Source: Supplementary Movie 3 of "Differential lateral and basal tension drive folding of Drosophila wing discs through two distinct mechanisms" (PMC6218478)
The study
The authors culture wing imaginal discs from early third-instar Drosophila larvae, film them live, and test which cellular and mechanical processes contribute to folding in the prospective hinge.

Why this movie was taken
It tests the role of cell division. Left, control disc; right, disc homozygous for Cdk1 E1-24 (labelled Cdc2 E1-24, the older gene name), a temperature-sensitive allele used to block cell division. Both discs express E-cadherin-GFP (grey), which labels adherens junctions and so outlines cells near their apical side. Discs were dissected at about 72 h after egg lay and immediately imaged at 30 °C, the restrictive temperature. Top panels (X-Y): apical view, dorsal left, posterior up. Bottom panels (Y-Z): cross-section, apical side up. Green arrows mark the hinge-hinge (H/H) fold site, magenta arrows the hinge-pouch (H/P) fold site. The printed clock gives time after the temperature shift, 0 to 875 min, about 5 min per frame. Scale bars 10 µm.

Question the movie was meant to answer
How do cell division and tissue shape over time compare between control and Cdk1 mutant discs?

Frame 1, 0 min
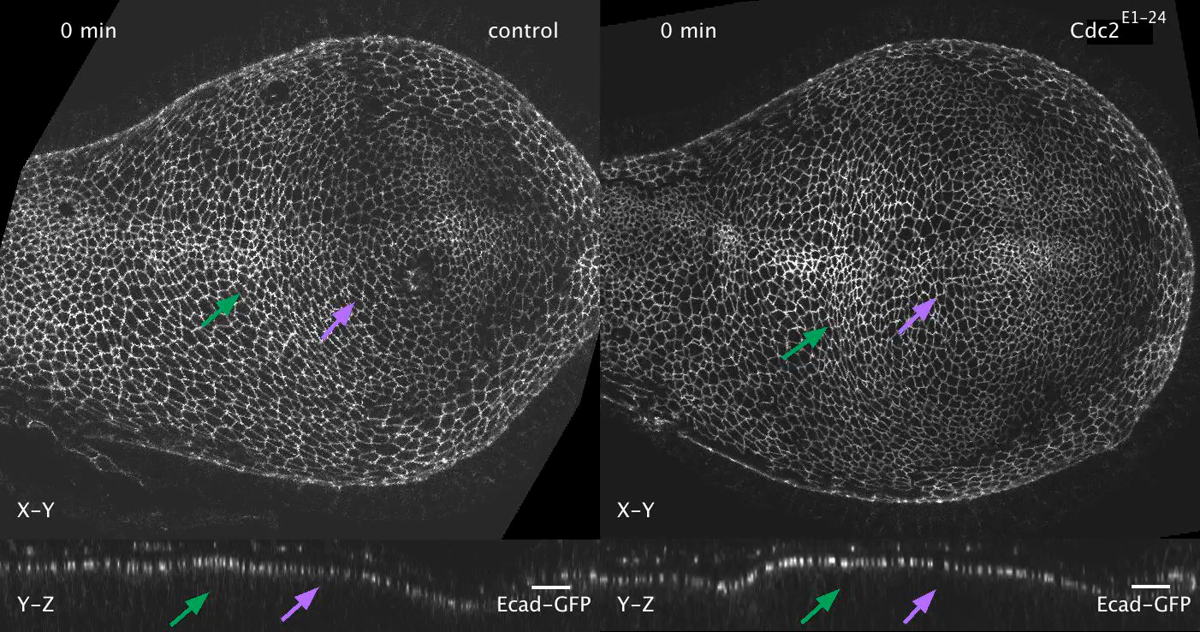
The wing disc is a sac whose folding layer is a single pseudostratified epithelium: tall, thin cells joined near their apical ends by E-cadherin junctions and resting basally on extracellular matrix. The notum, hinge and distal pouch lie along its length, and the hinge normally creases at stereotyped positions during third instar. These cells also proliferate: in disc epithelia, nuclei move apically for mitosis and cells round up at the surface before dividing. Division could therefore drive folding by crowding a confined sheet, or by local rounding that pulls the surface inward. Cdk1 drives mitotic entry, so inactivating it at 30 °C should hold cells in G2, blocking division while growth may continue.

At the temperature shift, both epithelia are continuous and essentially unfolded. In cross-section the junctions form a gently curving line, with no cleft at the H/H or H/P site; the mutant's shallow dip lies on the notum side of the H/H site. Both junction networks are similarly fine, with the smallest apices in the central pouch and larger ones near the margin, so the mutant probably proliferated near normally before the shift. A few wider, rounder outlines may be mitotic cells, but one frame cannot show divisions.

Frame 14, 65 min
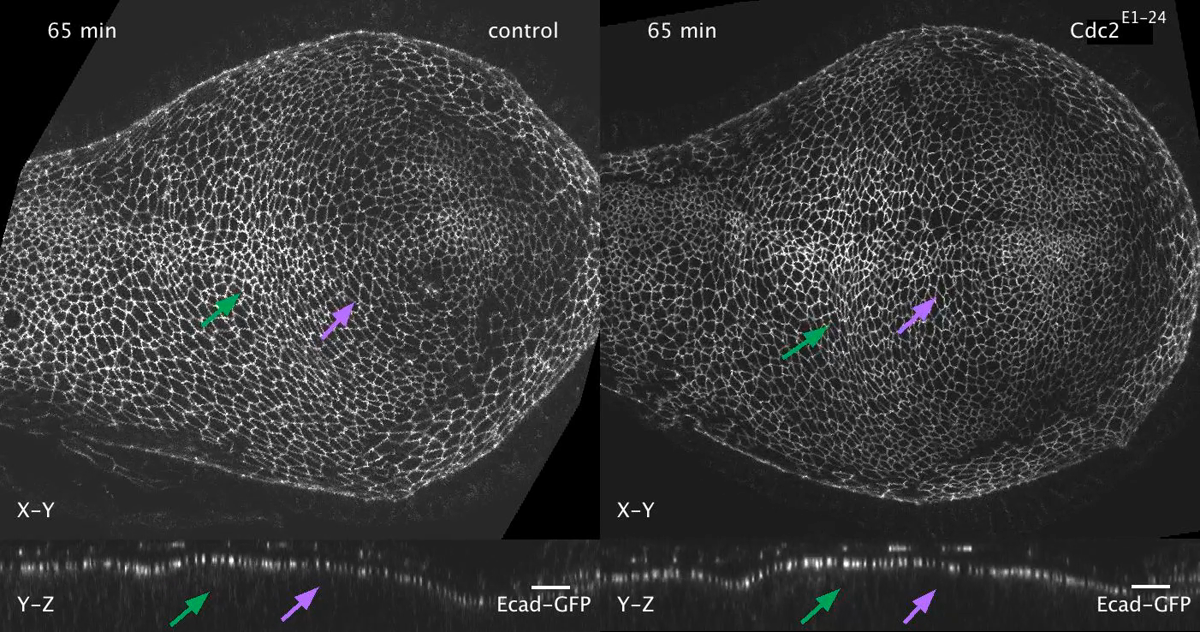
The control epithelium is still cycling, and single cells can be followed through division. A cell opens into a large, round apical outline over about 10–15 min, as expected when it rounds up at the surface for mitosis, then stretches and pinches, and two smaller apices take its place: near the distal pouch margin a round cell at 55 min is elongated by 60 min and gone by 65. Such cells appear on the notum side, in the hinge and in the pouch, but only about one is visible at a time. One ragged dark patch in the pouch, with bright specks in it, does not behave this way and is probably a gap in the projected junctions or a dying cell. The mutant shows no rounding, consistent with Cdk1 loss holding cells before mitosis, though an hour is short and few events are caught.

Neither disc has begun a true fold. The junction line stays nearly level at the H/H and H/P sites in both; the control has gained only a slight sag on the notum side of the H/H site, resembling the mutant's existing dip. Control division therefore occurs without leaving a lasting indentation here. Both outlines broaden by a few percent, perhaps from growth or relaxation in culture, and apical mosaics remain similarly fine.

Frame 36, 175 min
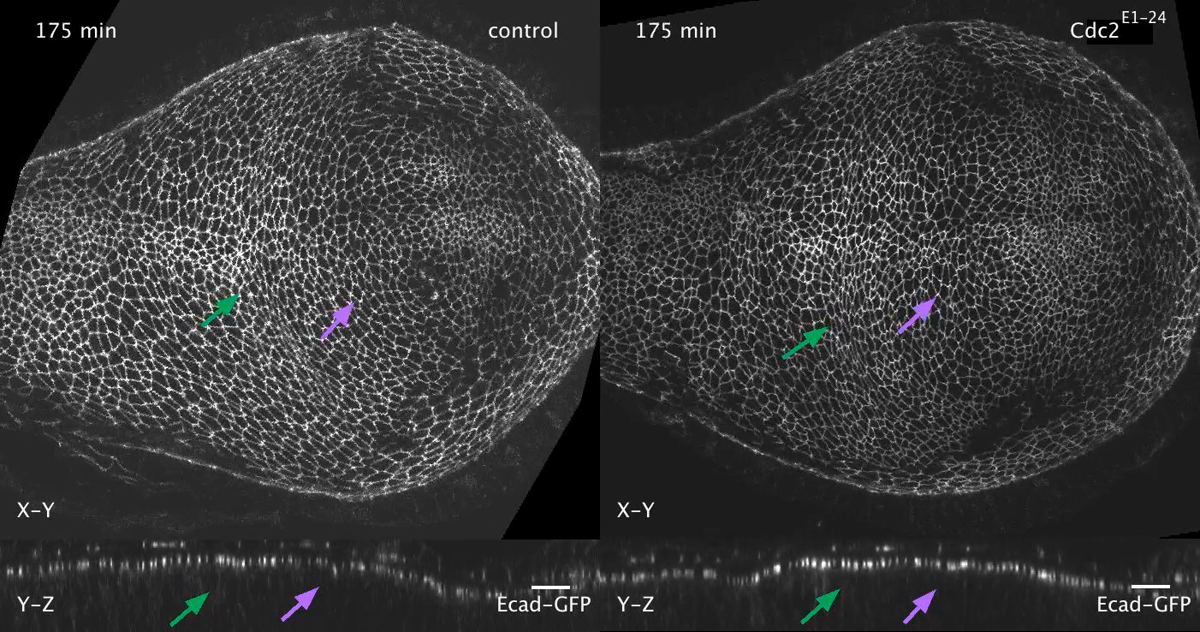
The control epithelium keeps dividing, while the mutant now looks arrested. Control cells round up to two to three cell diameters in the hinge, on the notum side and in the pouch, and the clearest go on to pinch: a hinge cell that is round at 75–80 min is drawn out into two lobes at 85 min, and small apices fill its place by 90 min. Some larger dark patches in the pouch near the H/P site look less regular and may be local dips of the surface. By 175 min the mosaic is nearly closed again. The mutant shows no comparable outlines, as expected if cells without active Cdk1 are held in G2.

Neither disc has folded: indentation at both future fold sites stays close to 1 µm in the mutant, and the control's H/H site has gained no more than a 1 µm dip since about 155 min. Even rounding close to the H/P site left no lasting fold. The control's slight sag beside the H/H site has largely flattened, so it was not an early fold. Its distal pouch, which slopes steeply basally, is slowly levelling, by about 1 µm relative to the hinge, so the pouch is probably spreading or flattening. Mutant apices have grown by at most about a tenth, so three hours at 30 °C has barely changed them.

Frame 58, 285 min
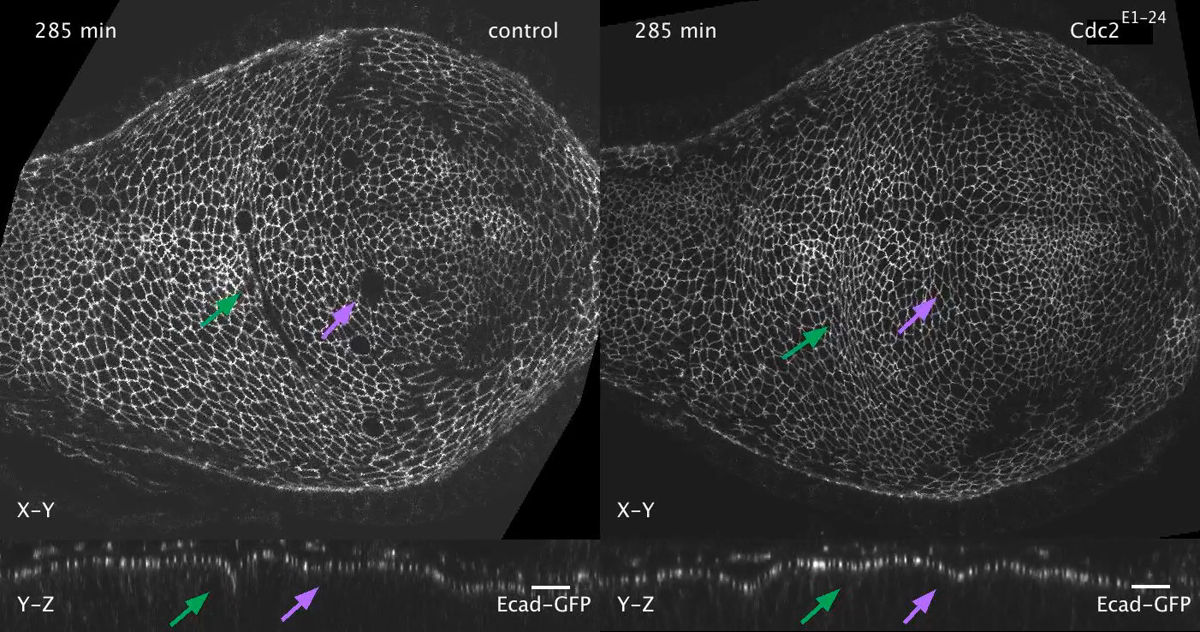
The control epithelium has begun its first true fold while still dividing. The junctions at the H/H site dip by about 2 µm from 205 min and 3–4 µm by 230–250 min, and plunge about 5 µm in a steep notch by 285 min. From above, a narrow groove opens first in the anterior hinge around 200 min and reaches posteriorly as a thin line of crowded apices by 270–285 min. Cells there are carrying their junctions basally, though the movie does not reveal the force.

Rounded cells become more frequent from about 210–220 min across hinge and pouch, and several divide in view: round at 270 min, two-lobed at 275, two small apices at 280. Some lie along or near the H/H groove, so a contribution there is possible. At the H/P site, however, deep dips opened briefly around 190 and 225–240 min, when dark round outlines lay nearby. The second grew shallower through about 270 min and was level by 280–295, suggesting rounding alone does not hold a fold.

The mutant still lacks rounding; one unusually large apex near its H/P site keeps a polygonal outline for some 50 min, so it is not a mitotic cell. Yet its junction line now dips about 2 µm at the H/P site and about 1 µm at the H/H site. These may be early indentations made without division, but they need to persist and deepen.

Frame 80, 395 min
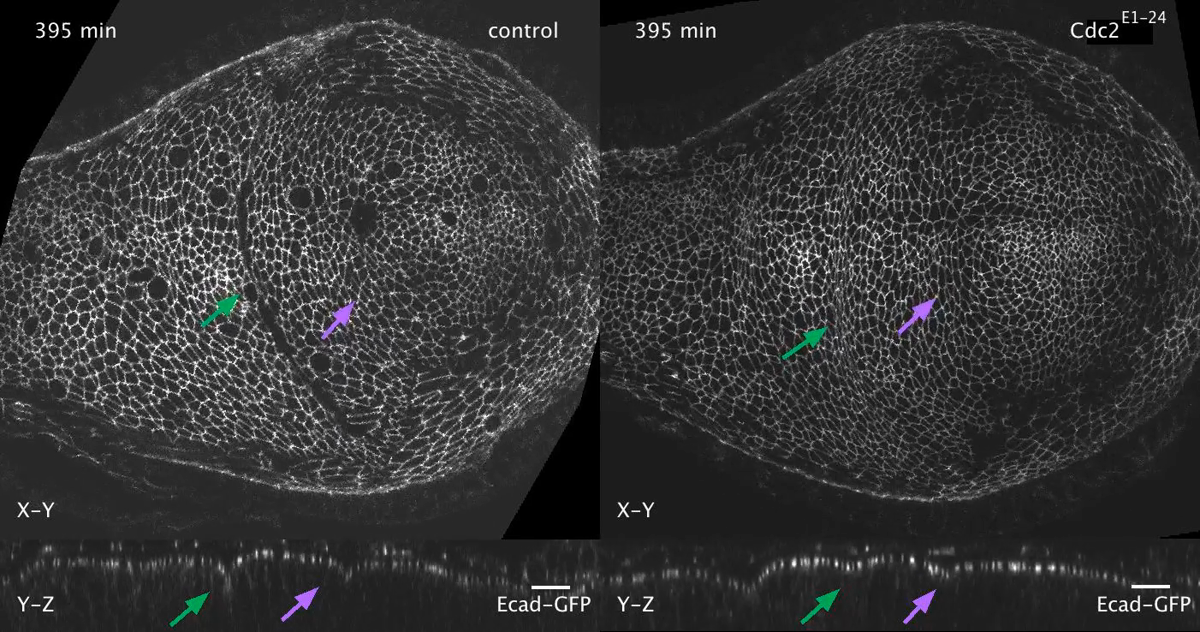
The control hinge is turning its H/H indentation into a continuous fold. The anterior part of the groove opens widest by about 360 min, the thin posterior line opens by 395 min, and the notch holds at 5–6 µm. Cells along the groove have probably carried their junctions below the surveyed apical surface, which leaves it dark, and neighbours may be recruited as the sheet bends beside them.

Division continues across pouch, hinge and notum side: a rounded cell at 350 min is two-lobed at 355 and replaced by small apices at 360. Some rounded cells border the groove, but they come and go while the groove persists, so rounding could assist it without being what holds it. A second dip has held at the control H/P site since about 370 min and is near 4 µm deep at 395 min, with a short slit beside it; given the earlier transient dips, it must still prove stable.

The mutant epithelium still shows no rounding. Its H/P dip has stayed at or above 2 µm since about 320 min, earlier than the control's held, and is close to 3 µm now. At the H/H site it dips just under 2 µm, with narrow apices aligned there. This supports early indentation without division; the mutant lags clearly at H/H, but hardly at H/P.

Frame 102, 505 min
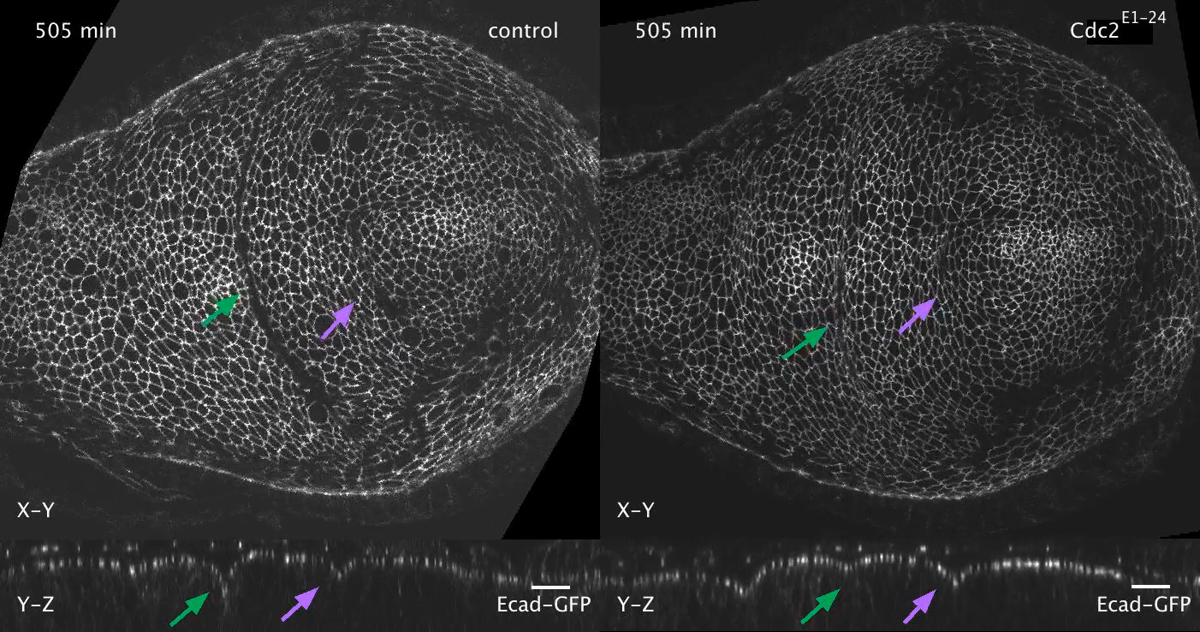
The mutant epithelium is now folding although its cells still show no mitotic rounding, so ongoing division does not appear necessary to start a hinge fold. Its H/P dip deepens steadily from about 3 µm at 395 min to about 4.5 µm at 505 min and sharpens into a V, nearly matching the control's; from above, a short dark slit shows there in some frames from about 490 min. At the H/H site, a narrow slit now separates the aligned apices where cells have probably begun carrying their junctions basally, but the cross-section there remains shallow, about 2 µm against 6 in the control. Apical constriction or tension and shape changes along the cells' lateral and basal sides could do this without mitosis; E-cadherin alone cannot distinguish them.

The control epithelium keeps its deep H/H fold, and its H/P dip now persists at about 5 µm, making it a second fold rather than another transient. Its cells still round up and divide across hinge and pouch, including beside the H/H groove, without obvious lasting effect on it. The mutant's H/H lag leaves room for division to speed or deepen that fold, although disc-to-disc variation could also explain it.

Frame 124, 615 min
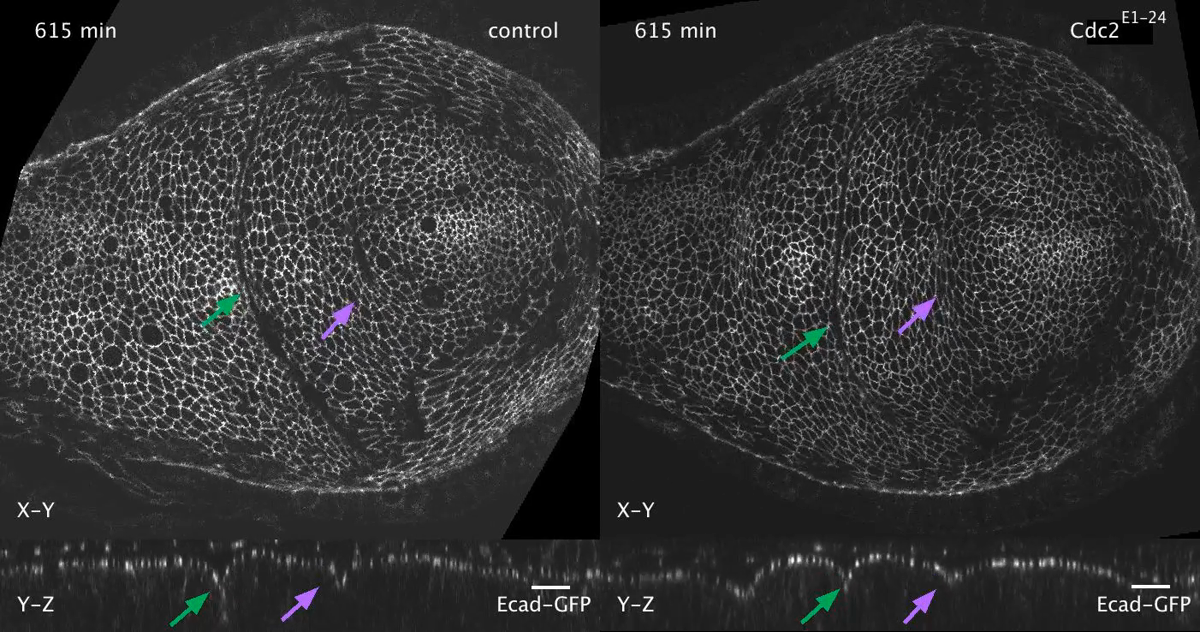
The mutant epithelium now folds at both stereotyped hinge positions with no mitotic rounding, strengthening the case that ongoing division is not required to start either fold. Its H/H site, about 2 µm deep until 515 min, drops quickly to 4 µm by 550 and 5 µm or more by about 605 min, while the slit above it lengthens into a curved line of narrowed, aligned apices. It reached 2 µm roughly five hours after the control's and well after its own H/P dip, the reverse of the control's order. The lag is therefore a delay rather than a failure, though the notch is still shallower than the control's, about 5 against 7 µm. The mutant's H/P indentation holds at 4–5 µm beneath a dark slit.

In the control, the H/H groove widens toward the anterior side, probably as more cells carry their junctions basally. Its H/P fold stays 5–6 µm deep, and another slit opens near the anterior margin. In both discs the H/P slit can look open in one frame and closed in the next while the section keeps its notch, so this flicker probably reflects how much of the fold floor the apical view catches. Control cells still divide, some beside the grooves, so division could modulate folding speed or depth. The matching positions suggest locally patterned changes in cell shape or tension, which E-cadherin cannot resolve.

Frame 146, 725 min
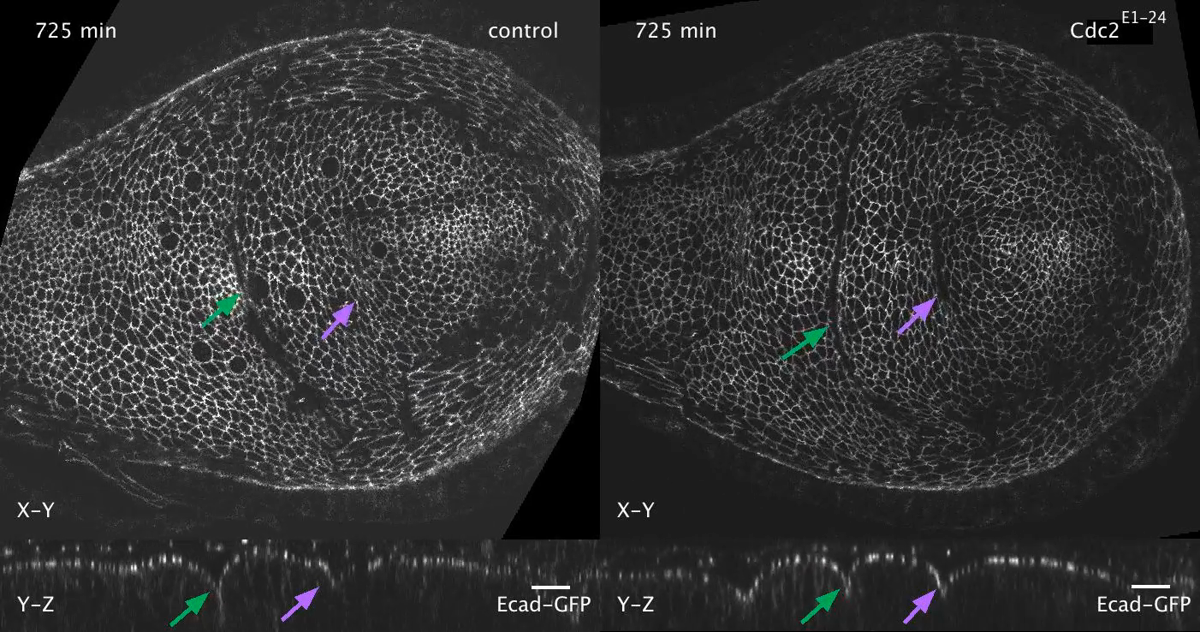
The division-blocked epithelium is deepening both hinge folds. Its H/P notch goes from about 4.5 to 6 µm, with a dark curved slit along the pouch border that has been present in most frames since about 635 min. Its H/H notch reaches about 6 µm and the slit above it is longer and more continuous, so the hinge arches up between two creases. No mitotic rounding appears, so folds can deepen as well as start without it. The mutant's original notum-side dip is also about 6 µm deep. It was there from the start and has deepened gradually, and it lies where the notum–hinge fold, one of the three stereotyped folds of this disc, is expected (PMC6838681).

The control's H/H cleft is deeper, close to 8 µm, while its H/P notch stays at 5–6 µm, about the same as the mutant's; its slit only flickers from frame to frame. Any mutant lag is therefore specific to H/H, which argues against a general need for division. Control divisions are now at their most frequent: a hinge cell that is round at 710–715 min is two-lobed at 720. Rounded cells lie beside the H/H groove, which locally looks narrower but remains continuous, so they could be disturbing the fold edge for a short time.

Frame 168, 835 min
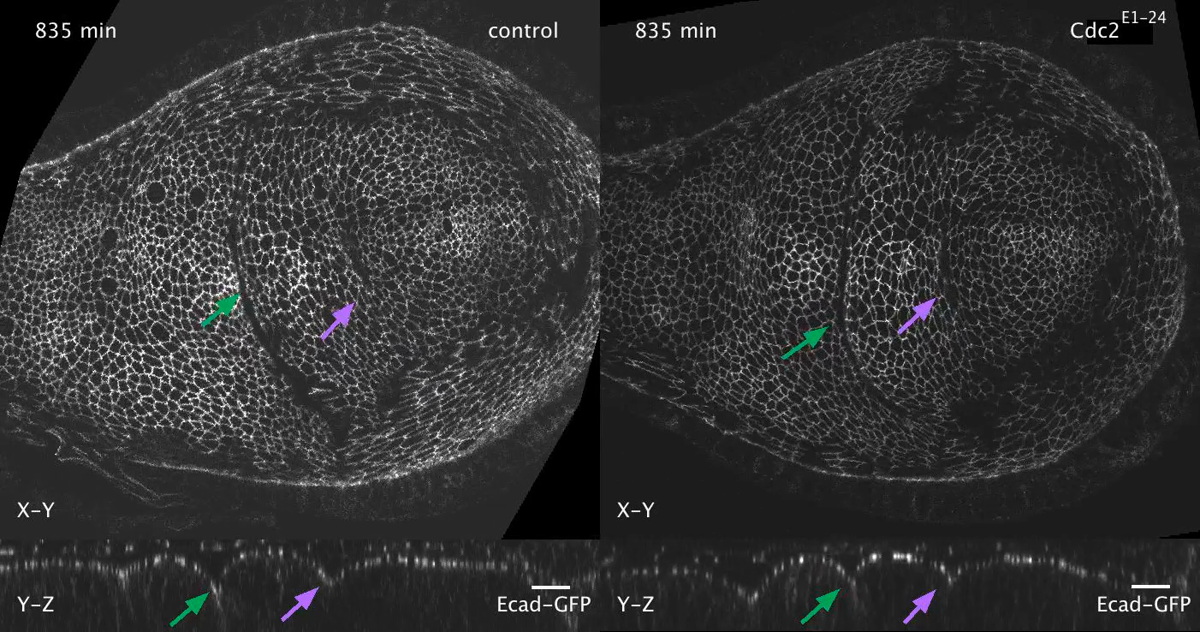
Both epithelia are now mainly extending and maintaining folds, and the division-blocked disc keeps pace. In the mutant, the H/H slit curves farther along the anterior hinge as more cells probably carry their junctions basally, and a faint column of junction signal trails below the notch, as in the control, suggesting that the walls of a closed cleft lie against each other. Its H/P notch eases from about 6.5 to 5 µm after 770 min but persists. No mitotic rounding appears. Its notum-side trough reaches about 7 µm, and from about 780 min the control holds a smaller dip, near 3 µm, at a comparable place, so this is probably the notum–hinge fold rather than a mutant defect.

In the control, the H/H groove beside the rounded cells of 725 min is smooth and continuous by 745 min, after those cells had gone, so division did not lastingly remodel the fold edge. Its H/P notch stays 5–6 µm deep although its slit flickers in the apical view.

Mutant apices between the folds are now about half again as large as at the shift, roughly 5 to 8 µm², and pouch apices have grown by about a quarter. Control hinge apices stopped widening near 7 µm² much earlier, and its pouch apices are no larger than at the start. Growth without division would explain enlargement in both mutant regions; stretching over the arched hinge may add to it there.

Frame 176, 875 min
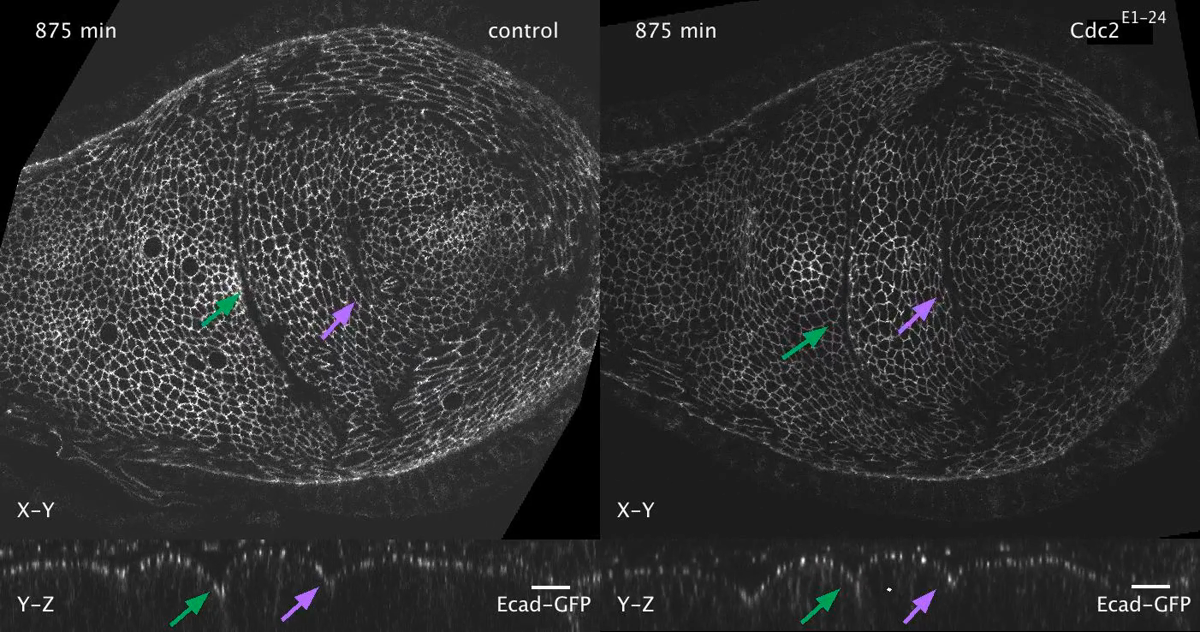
The division-blocked epithelium ends the movie holding both hinge folds, with no mitotic rounding. Its H/H notch is about 6 µm deep, against 8 in the control, and its H/P notch about 5 µm, the same as the control's, with narrow apices lined up on the pouch side of the slit. Ongoing division is therefore not required to start, deepen or maintain either fold, though this is one disc per genotype. Divisions before the shift could still matter: modelling suggests that the pattern of early growth can be enough to set where folds form (PMC6838681).

Control cells keep rounding up, mainly on the notum side and in the hinge. One beside the posterior H/H groove opens by 850 min, seems to merge with the groove at 860 and is gone by 870, leaving the groove continuous: a transient disturbance. The control H/P slit is still dark and curved along the pouch border, above a steady notch.

Folding in this hinge has been attributed to a local decrease in basal tension and an increase in lateral tension, and not to apical constriction (PMC11961693). Either could act without mitosis, but E-cadherin cannot test them here.

